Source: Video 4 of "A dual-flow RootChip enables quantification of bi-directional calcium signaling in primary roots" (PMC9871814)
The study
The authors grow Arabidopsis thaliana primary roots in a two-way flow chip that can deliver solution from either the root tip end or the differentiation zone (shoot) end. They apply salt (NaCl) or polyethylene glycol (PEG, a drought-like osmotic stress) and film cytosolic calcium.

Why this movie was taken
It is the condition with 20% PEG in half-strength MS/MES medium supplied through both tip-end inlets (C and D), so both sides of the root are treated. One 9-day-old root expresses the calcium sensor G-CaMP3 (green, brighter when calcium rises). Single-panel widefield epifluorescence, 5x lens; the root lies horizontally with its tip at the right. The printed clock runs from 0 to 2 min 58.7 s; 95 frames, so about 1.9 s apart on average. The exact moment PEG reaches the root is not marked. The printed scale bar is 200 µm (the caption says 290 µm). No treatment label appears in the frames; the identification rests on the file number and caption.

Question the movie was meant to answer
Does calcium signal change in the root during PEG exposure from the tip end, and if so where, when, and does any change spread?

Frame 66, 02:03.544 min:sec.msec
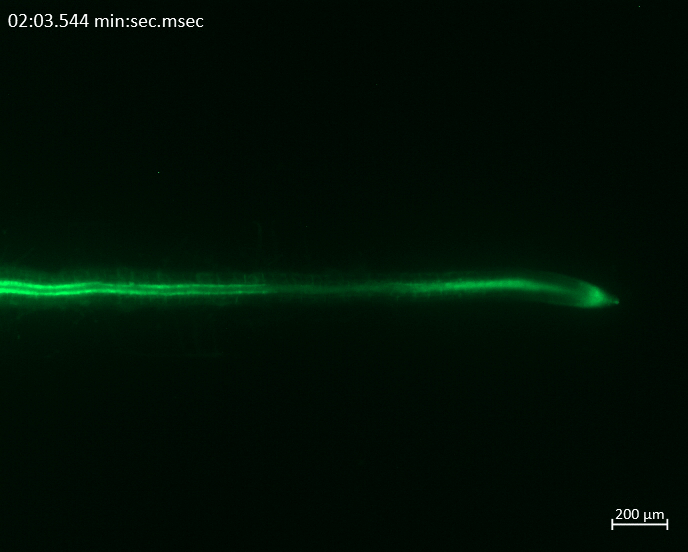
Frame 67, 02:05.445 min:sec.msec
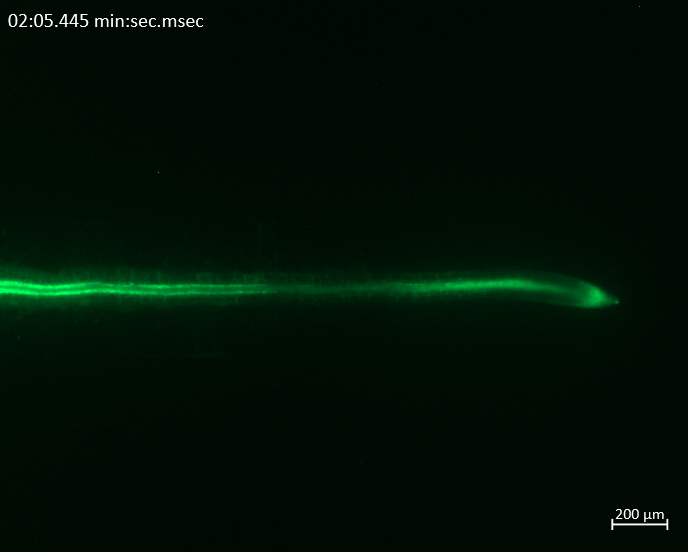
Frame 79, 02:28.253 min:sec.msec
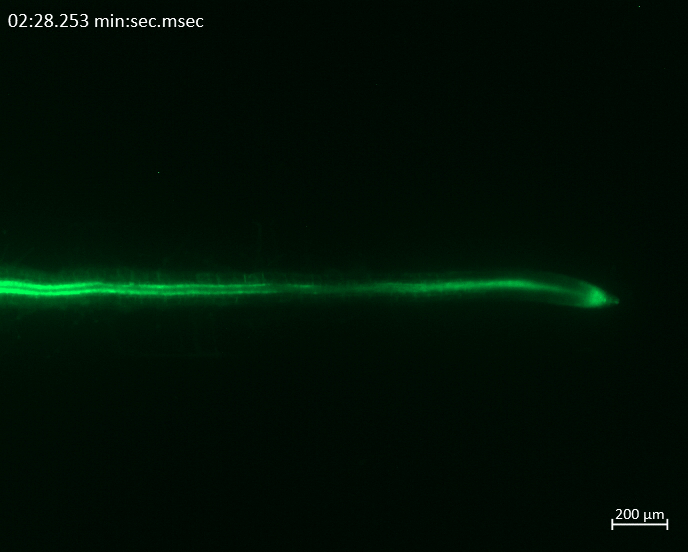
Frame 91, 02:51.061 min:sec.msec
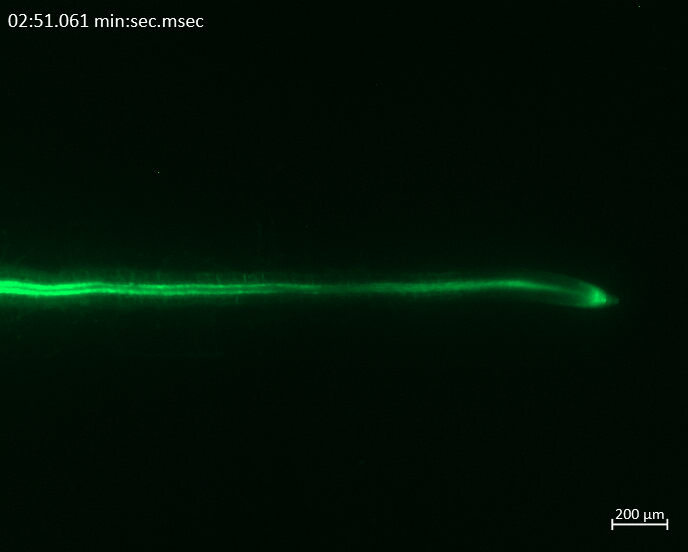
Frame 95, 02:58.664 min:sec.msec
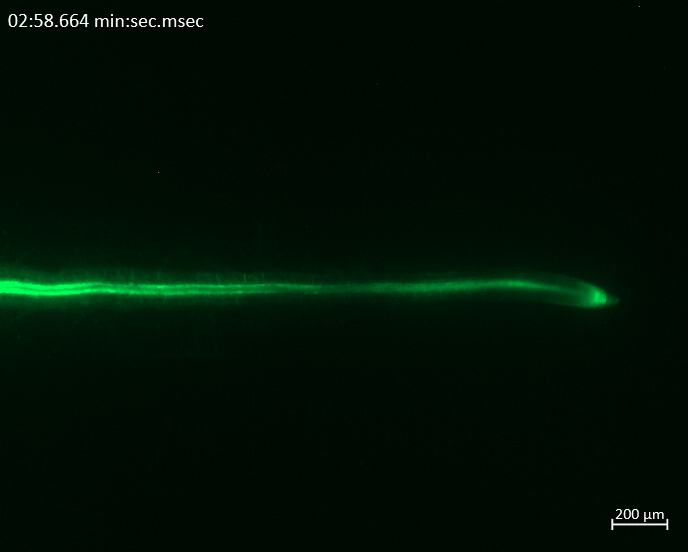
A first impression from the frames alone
The older stele responds most at the end farthest from the PEG inlet, and its strands later lengthen toward the tip. Seen: the paired stele strands become brightest, partly saturated, at the shoot edge of the field. Their visible tipward end sits near 1.2 mm behind the tip for a long period. From about 2:11 a thin continuation appears ahead of it, strengthens in place, and then stops at a fixed position. This gradient and recruitment run opposite to the tip-to-shoot order expected from tip-end delivery. Known: water potential and xylem or phloem pressure change quickly along vascular tissue. Inference: a pressure or water-loss signal in mature vasculature may open calcium entry first where the tissue is most mature, with recruitment moving toward younger stele. Faster uptake through mature root surfaces, or a change in focus, could look similar.

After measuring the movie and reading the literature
Drought-stressed root's old core lights up tipward
In both filmed Arabidopsis roots given a drought-like solution from the tip (2 of 2), the main calcium rise in the central strands of the older root runs from old tissue toward young, opposite to the flow and to the direction the paper's text describes, though why is untested.

A root in a drought-like solution loses water and its cells respond with calcium. The paper feeds PEG from the tip and reports a signal starting in the root cap and moving toward the shoot. The first reader thought the older vascular core behaved the other way round.

What cannot be tested comes first. There is no tracer of PEG arrival, no calcium-insensitive reference and no pressure measurement, and each movie is one root. The cause is therefore open.

What is seen largely supports the reader on direction. In the strands of the older core, half-rise comes at about 60 s near 1.65-2.05 mm behind the tip, 87 s near 1.45 mm, 131 s near 1.25 mm and 146 s near 1.05 mm. The slope excludes zero, also in light summed across the root. The other tip-fed PEG movie repeats it, giving 2 of 2. Among all PEG movies it is 3 of 4: the shoot-fed root agrees, where tipward also matches the feed, but the one-sided shoot-fed root runs shootward. Tip salt runs shootward and the control is flat.

Several measurements go against the simple story. The first fifth of the summed light moves weakly shootward in both tip-fed PEG roots, and outer tissue shows no tipward half-rise in this movie. The second root's order is not monotonic at its old end. The far end is brightest only in absolute terms; relative rises are similar at 0.6-0.75, 1.5 and 2.1 mm. The late 'lengthening' is a detached patch that lights at about 139 s, with the gap behind it filling at 154-158 s. Focus is weakened as an explanation, not excluded.

The best reading is a delayed second domain in mature stele, whose main rise runs from old to young in tip-fed PEG. It may be a travelling signal or simply older cells responding sooner. The authors' estimate that fluid crosses the channel in under two seconds would make feed direction unimportant, but it sits badly with a young root that hardly responds when PEG comes from the shoot end.

The source plots the pattern in Fig 6B while its text says shootward and always away from the contact site. Supplemental Fig 4 was read by legend only. The nearest other paper opened reports a partly autonomous sub-apical response to extracellular ATP. What is left as new is narrow: two movies that qualify the paper's directional claim.

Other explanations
1. Maturity-graded delay with no travelling signal (about 0.4 as mechanism within the best reading). For: V2 and V4 share the order despite reversed feed; the detached segment fits. Against: V6 is reversed. Cannot be separated from a travelling signal here.

2. PEG reaching or entering the mature root from the shoot side, or faster uptake there (0.15). No tracer, so untested. Against: the tip responds from ~10 s and V4's outer tissue rises shootward at its 25% level.

3. Focus change or shrinkage (0.15). For: blurred stele at frame 1 splitting into sharp strands; shifts of up to 1 px and changing flank detail. Against: summed light rises 40-90% with tipward half-rise; control flat.

4. Only a tip-to-shoot wave, as in the paper's text (0.1 for the stele strands). For: early summed light in V4 and V8, V4 flanks. Against: strand and summed half-rise beyond 1.05 mm (V4) and 1.2 mm (V8).

5. Baseline sensor or tissue gradient. Explains most of the absolute brightness gradient (relative rises are similar), not the timing.

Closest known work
- PMC9871814 (opened; source): same data; plots the pattern, describes tip PEG as shootward only.
- PMC10286661, Matthus 2022 (opened, passages): nearest of other papers. Extracellular ATP gives a first signal in the apical millimetre and a partly autonomous sub-apical one. Same: two origins. Different: stimulus, and the passages read describe no tipward stele front.
- PMC7503278, Krogman 2020 (opened, passages): cell-type GCaMP3 lines with different timings to several stimuli including NaCl; the passages read include no PEG test.
- PMC5613247 (not opened; abstract): osmotic calcium rises in roots, cytosol versus nucleus.
- PMC10816847 (not opened; abstract): salt triggers rapid hydraulic and calcium waves from root to shoot in potato.
- Choi 2014, as described by the source paper (not opened): calcium wave splitting shootward and tipward in the primary root after salt at a lateral root. Tipward travel itself is therefore not new.

Left as new: the tipward order of the main mature-stele rise under tip-fed PEG, 2 of 2 movies, against the source's text.

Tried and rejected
- Old end responds most: rejected in relative terms.
- Smooth late lengthening: rejected; new segment appears detached.
- Drift, splice, illumination change as the cause: rejected. Focus: weakened, not excluded.
- Tipward order at earliest onset: not supported in summed light (V4, V8 shootward). On strands the first 20% is tipward in V4 (-72, -136 to -23) and V8 (-79, -128 to -47).
- Tipward order as a rule for all PEG: rejected by V6.
- V3 as a direction check: strand slopes exclude zero; summed-light slopes do not (-5 to 88; -18 to 101), so it is a moderate check.
- The distance cut-offs in a check (1.05 mm V4 and V2, 1.2 V8, 1.0 V3, 0.65 V6) were chosen after seeing kymographs; with one 1.0 mm cut for all every strand sign is the same.
- V8 has a flow or focus disturbance early.
- Hydraulic cause: cannot be tested here.
- Printed output of checks was cut off; V10 was re-measured in a check.

